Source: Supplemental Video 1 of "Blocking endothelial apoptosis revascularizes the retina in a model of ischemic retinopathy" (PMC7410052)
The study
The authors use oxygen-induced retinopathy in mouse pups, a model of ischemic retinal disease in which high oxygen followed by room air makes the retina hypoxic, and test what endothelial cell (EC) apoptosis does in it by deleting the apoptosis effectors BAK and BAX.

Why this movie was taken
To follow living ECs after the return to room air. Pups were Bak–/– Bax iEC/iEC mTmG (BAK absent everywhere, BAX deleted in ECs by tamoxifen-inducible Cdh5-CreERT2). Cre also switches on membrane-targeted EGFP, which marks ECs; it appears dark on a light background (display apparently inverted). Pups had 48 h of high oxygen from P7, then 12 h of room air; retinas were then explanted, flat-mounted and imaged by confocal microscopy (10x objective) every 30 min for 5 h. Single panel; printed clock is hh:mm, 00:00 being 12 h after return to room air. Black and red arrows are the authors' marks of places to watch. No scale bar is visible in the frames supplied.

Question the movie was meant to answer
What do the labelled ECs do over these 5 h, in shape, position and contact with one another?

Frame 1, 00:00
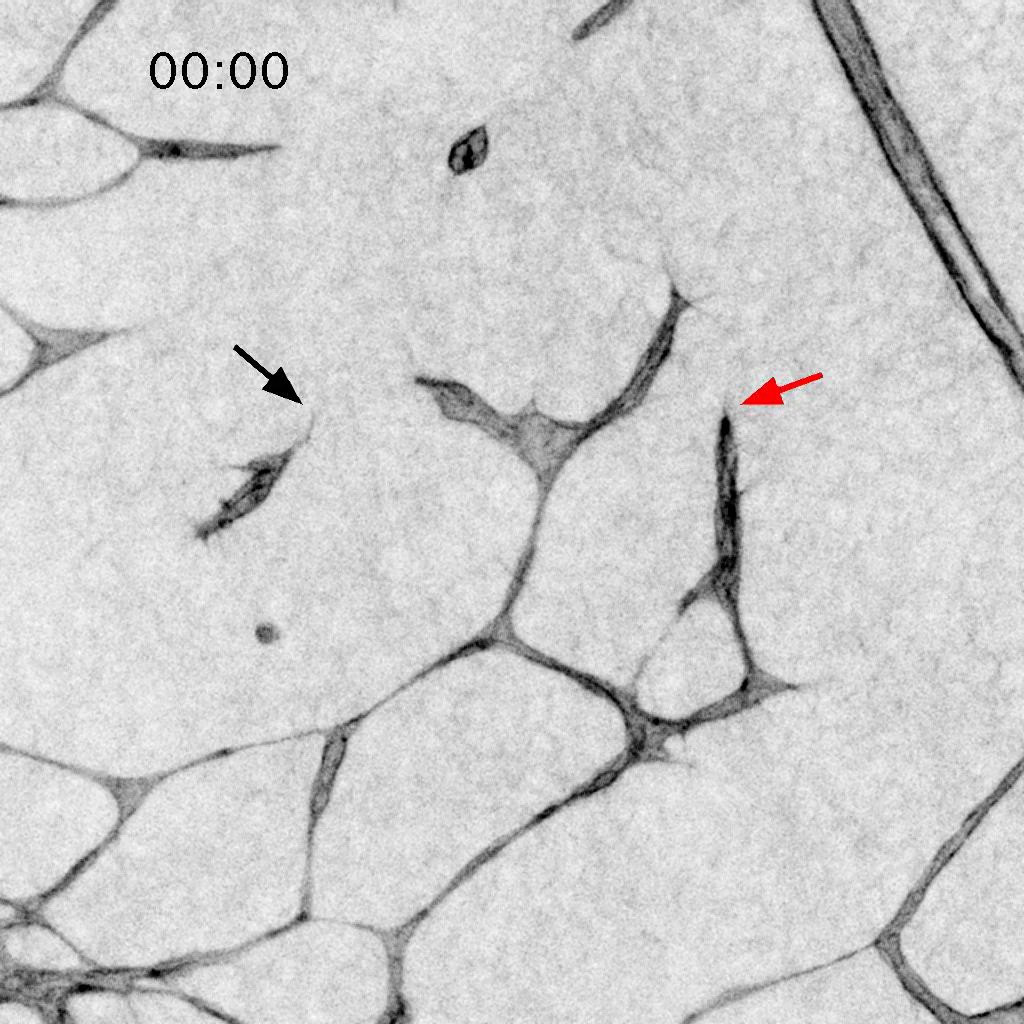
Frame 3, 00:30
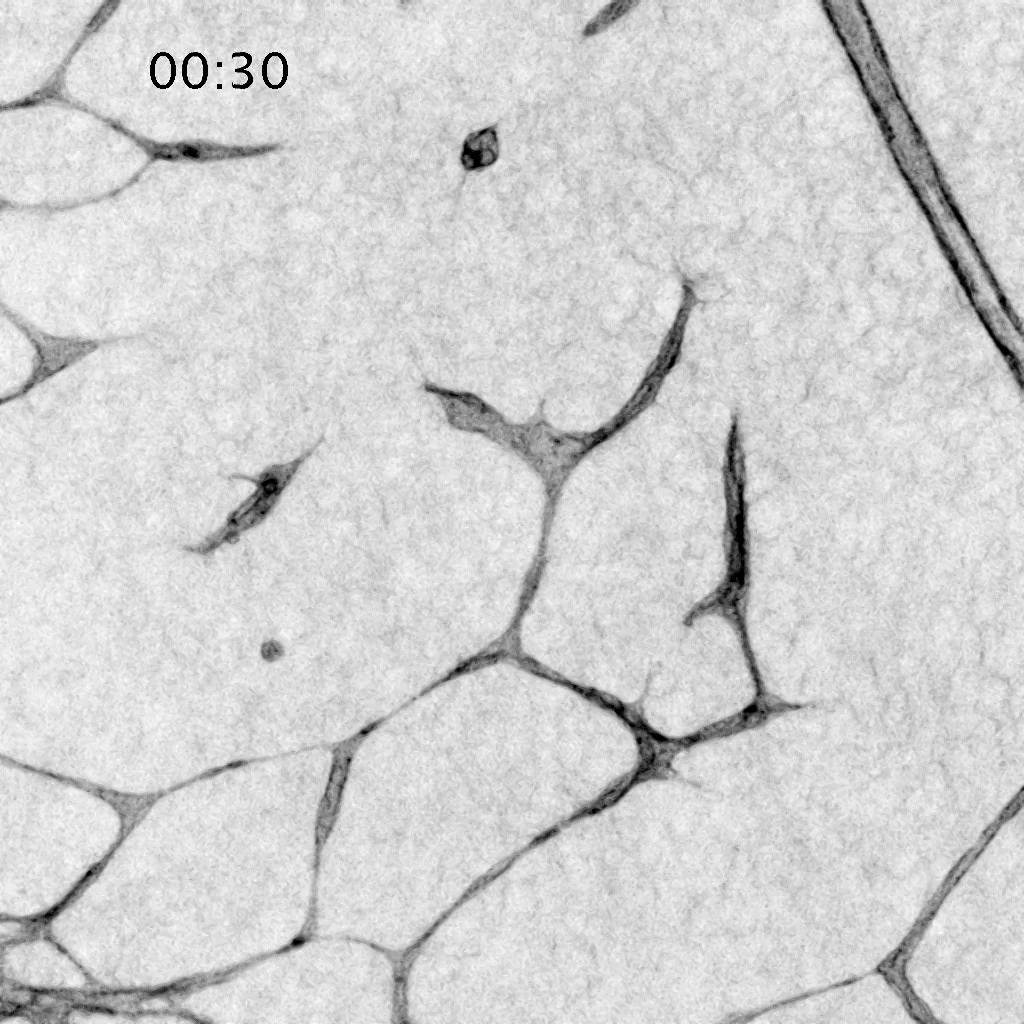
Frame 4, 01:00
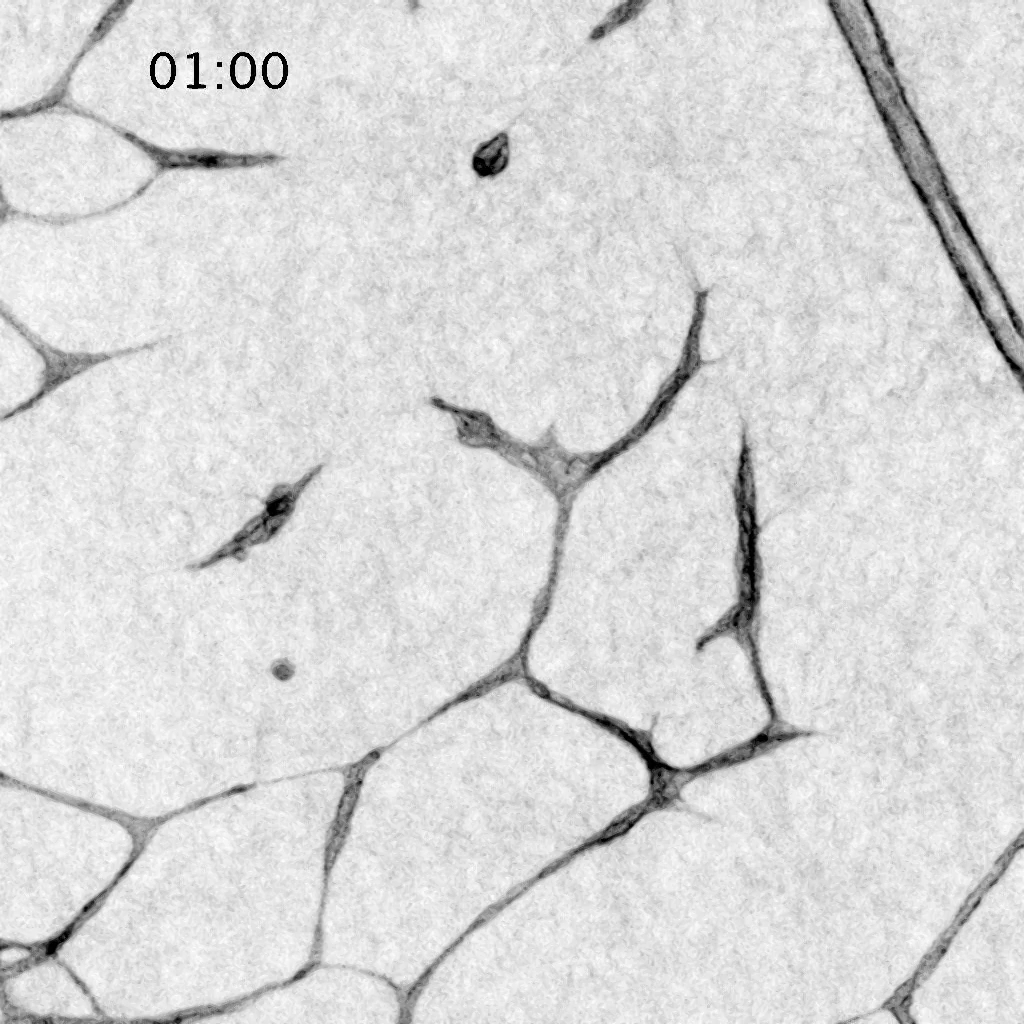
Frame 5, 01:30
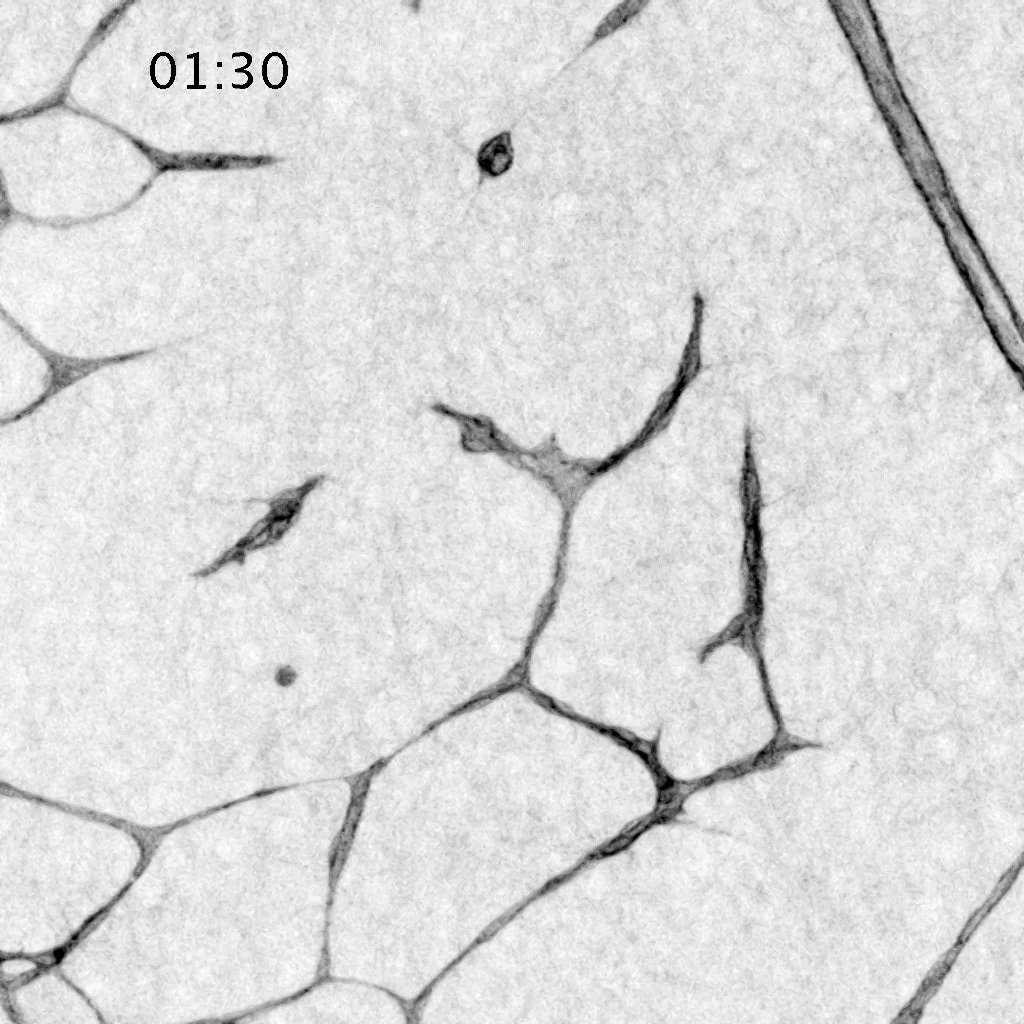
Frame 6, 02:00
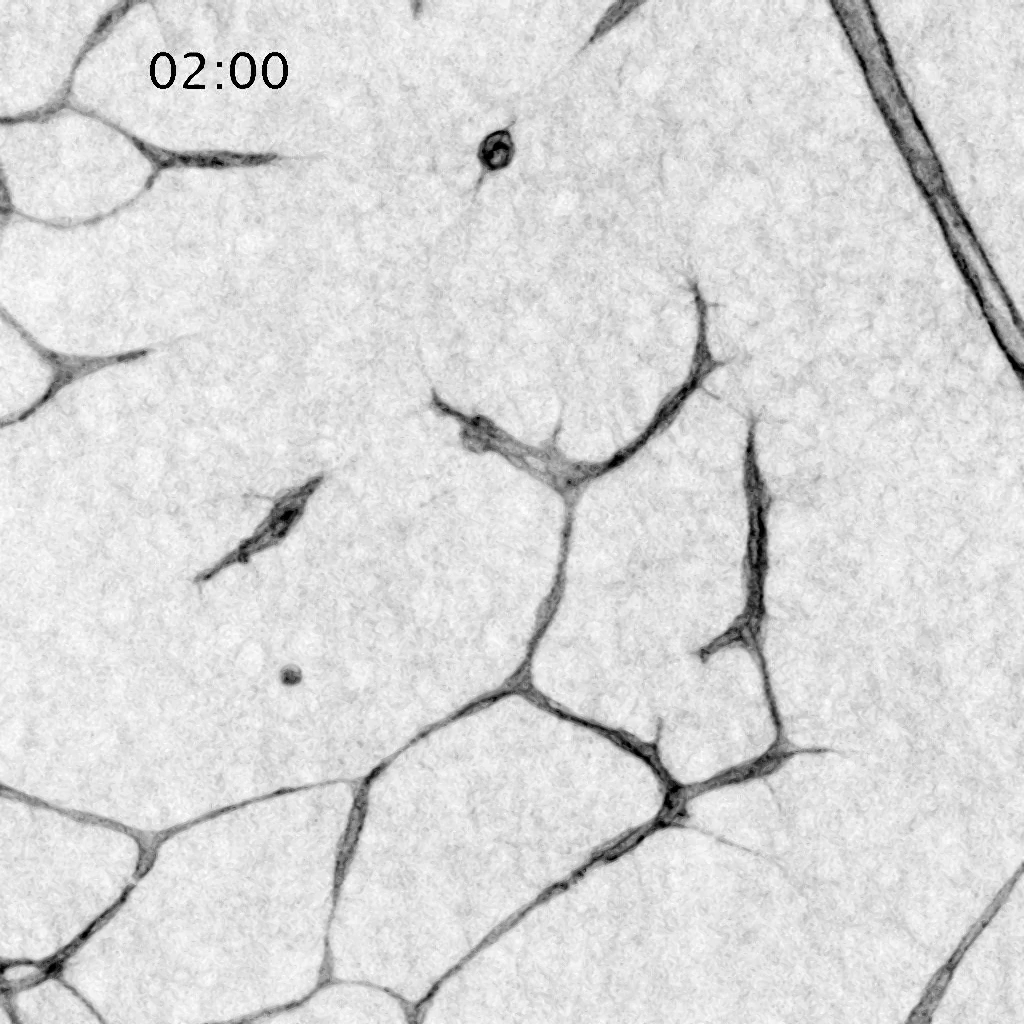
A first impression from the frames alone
Near-collapsed capillary bridges regain vessel thickness without a new sprout, possibly by taking EC material from a neighbouring segment. Seen: at 00:00 the bridge is a bare thread and the adjoining descending segment has a thick, dense upper end. From 01:30 the thread thickens, and by 04:00 it is a continuous strand to the central junction, while the descending segment looks slimmer. The link beyond pinches near 01:30 and is filled by 03:30. Inference: spared ECs may re-enter regressing segments through the junction, which is a rescue route separate from the sprout fusions the authors marked. Old basement membrane sleeves are known to guide regrowth in other vascular beds. A focus shift could mimic part of the thickening.

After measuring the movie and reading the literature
Thinned retinal capillary links refill without breaking
In one film of a retina whose blood-vessel cells lack the BAK and BAX death proteins, two thinned but unbroken capillary links regained labelled vessel-cell membrane within about three hours, one fully and one only in part; the source is untested, and a neighbouring branch could at most have supplied a minority.

The first reader saw two thin capillary links regain thickness and suggested that cells from a descending neighbour supplied them. What cannot be tested comes first: there is no nuclear label, no z-stack, no collagen IV and no apoptosis-competent movie, so cell entry, sleeve guidance and dependence on BAK/BAX loss are all untested.

The refilling is real, but fully so in only one of two links. After tracking the junctions through drift, the link toward the central junction falls to its weakest at 0:30-1:00, then recovers by about 3:30, widening near the shared junction from 5 to 11-15 pixels. The left bridge gains about 83% of signal, about 65% after correcting for an 11% brightening of a reference cell, but its part next to the shared junction never widens. Both threads stayed above background in every frame, so neither was an empty gap.

Where does the material come from? In the central link the rise is ordered, earliest toward the central junction and latest at the shared one (rho -0.86, p 0.013), so that link fills from the end away from the descending branch. The left bridge shows no such order (p 0.86): its right side half-rises before its left, though a dark spot moves rightward. The descending branch's upper part loses about a fifth of its signal after correction, while its foot gains; its net loss is around one eighth of what the two links gain. It may have contributed a minority, particularly to the bridge, but is unlikely to be the main source. A lower thread I had considered a stable control also redistributes along its length.

My best reading, about 60%, is that surviving endothelial cells spread or move along thinned, unbroken links. Resident-cell spreading in place, reporter increase and focus remain possible.

Across three movies, 7 of 15 hand-chosen links began thin and 7 of 7 gained signal at their weakest part; picking the weakest part favours this. One link in Video 3 is clear by eye, but filling order was not significant outside the central link.

The paper reports sprouting reassembly, predetermined paths and inferred recanalization, shows regressed and restored networks in fixed tissue, unchanged cell number and endpoint width. It does not describe still-connected threads refilling. In cornea, partly regressed vessels that keep their endothelium are known to recover, and endothelial migration is known to empty regressing segments. This is a modest new case of a known kind.

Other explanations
1. Donation from the descending segment through B. As the main source, about 10%; as a minority contribution, especially to the B side of A-B, not excluded (about 25%). For: its upper part loses about 20% after gain correction and slims; the B side of A-B rises early. Against: that loss is partly matched by the gain in its own foot, and net loss is roughly one eighth of the combined gain of A-B and B-C (my arithmetic); B-C fills from C.

2. Resident-cell spreading or more reporter, without net movement. About 20%. For: A-B half-rise is unordered, most segments gain raw signal. Against: B-C fills in order from one end, a spot travels.

3. Focus, flattening or display gain. About 10% as main cause. For: 10x/0.4 imaging, no z information in Methods, 11% gain in the round cell, B-side of A-B brightens without widening and dips at 0.5-1.5 h when the background lightens. Against: gains are 65-80% or more, B-C widens 5 to 15 px, other segments do not rise in parallel.

4. New sprout fusing with the thread. Below 5%: the links were continuous and no free tip is seen arriving.

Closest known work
Nearest: PMC6863948 (opened): cornea after stopping angiogenesis inhibition; partly regressed vessels that keep their ECs recover rapidly, empty basement membrane sleeves are not reused. Same: thinned, still endothelial links recover. Differs: perfused, days, vasodilation. Left as new: the same class of recovery in unperfused hypoxic retinal explant over hours, with end-to-end order in one link.

PMC7410052 (opened): same data; reassembly, predetermined paths and inferred recanalization; no per-link dynamics.

PMC4401640 (opened): ECs leave a segment during regression in mouse retina and zebrafish; opposite direction.

PMC3655287 (opened): EC islands bridged by collagen IV tracks implicated in mesenteric regrowth; fixed tissue, not tracked. It cites Mancuso et al. 2006 (not opened) for regrowth along empty sleeves in tumours.

PMC4401649 (abstract only): cell rearrangement in zebrafish pruning; regression only.

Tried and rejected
My earlier claims that both fronts come from the far ends, that the descending branch lost no measurable signal, and that D-E stays thin as a clean negative were withdrawn after a check. The threshold front in A-B is not backed by half-rise times. A least-cost-path null was discarded because it detoured onto the real thread; parallel offset bands replaced it. Junction A's web as donor: its disc rises 86 to 147. The disc at F falls 333 to 253, but a sprout leaves there, so it was not assigned. Ordered filling in D-E (p 0.12), Video 3 e-f (p 0.22) and Video 2 a-b (p 0.95) is not significant. Brightest-spot tracking in B-C jumps and was not used. Links were chosen by hand.

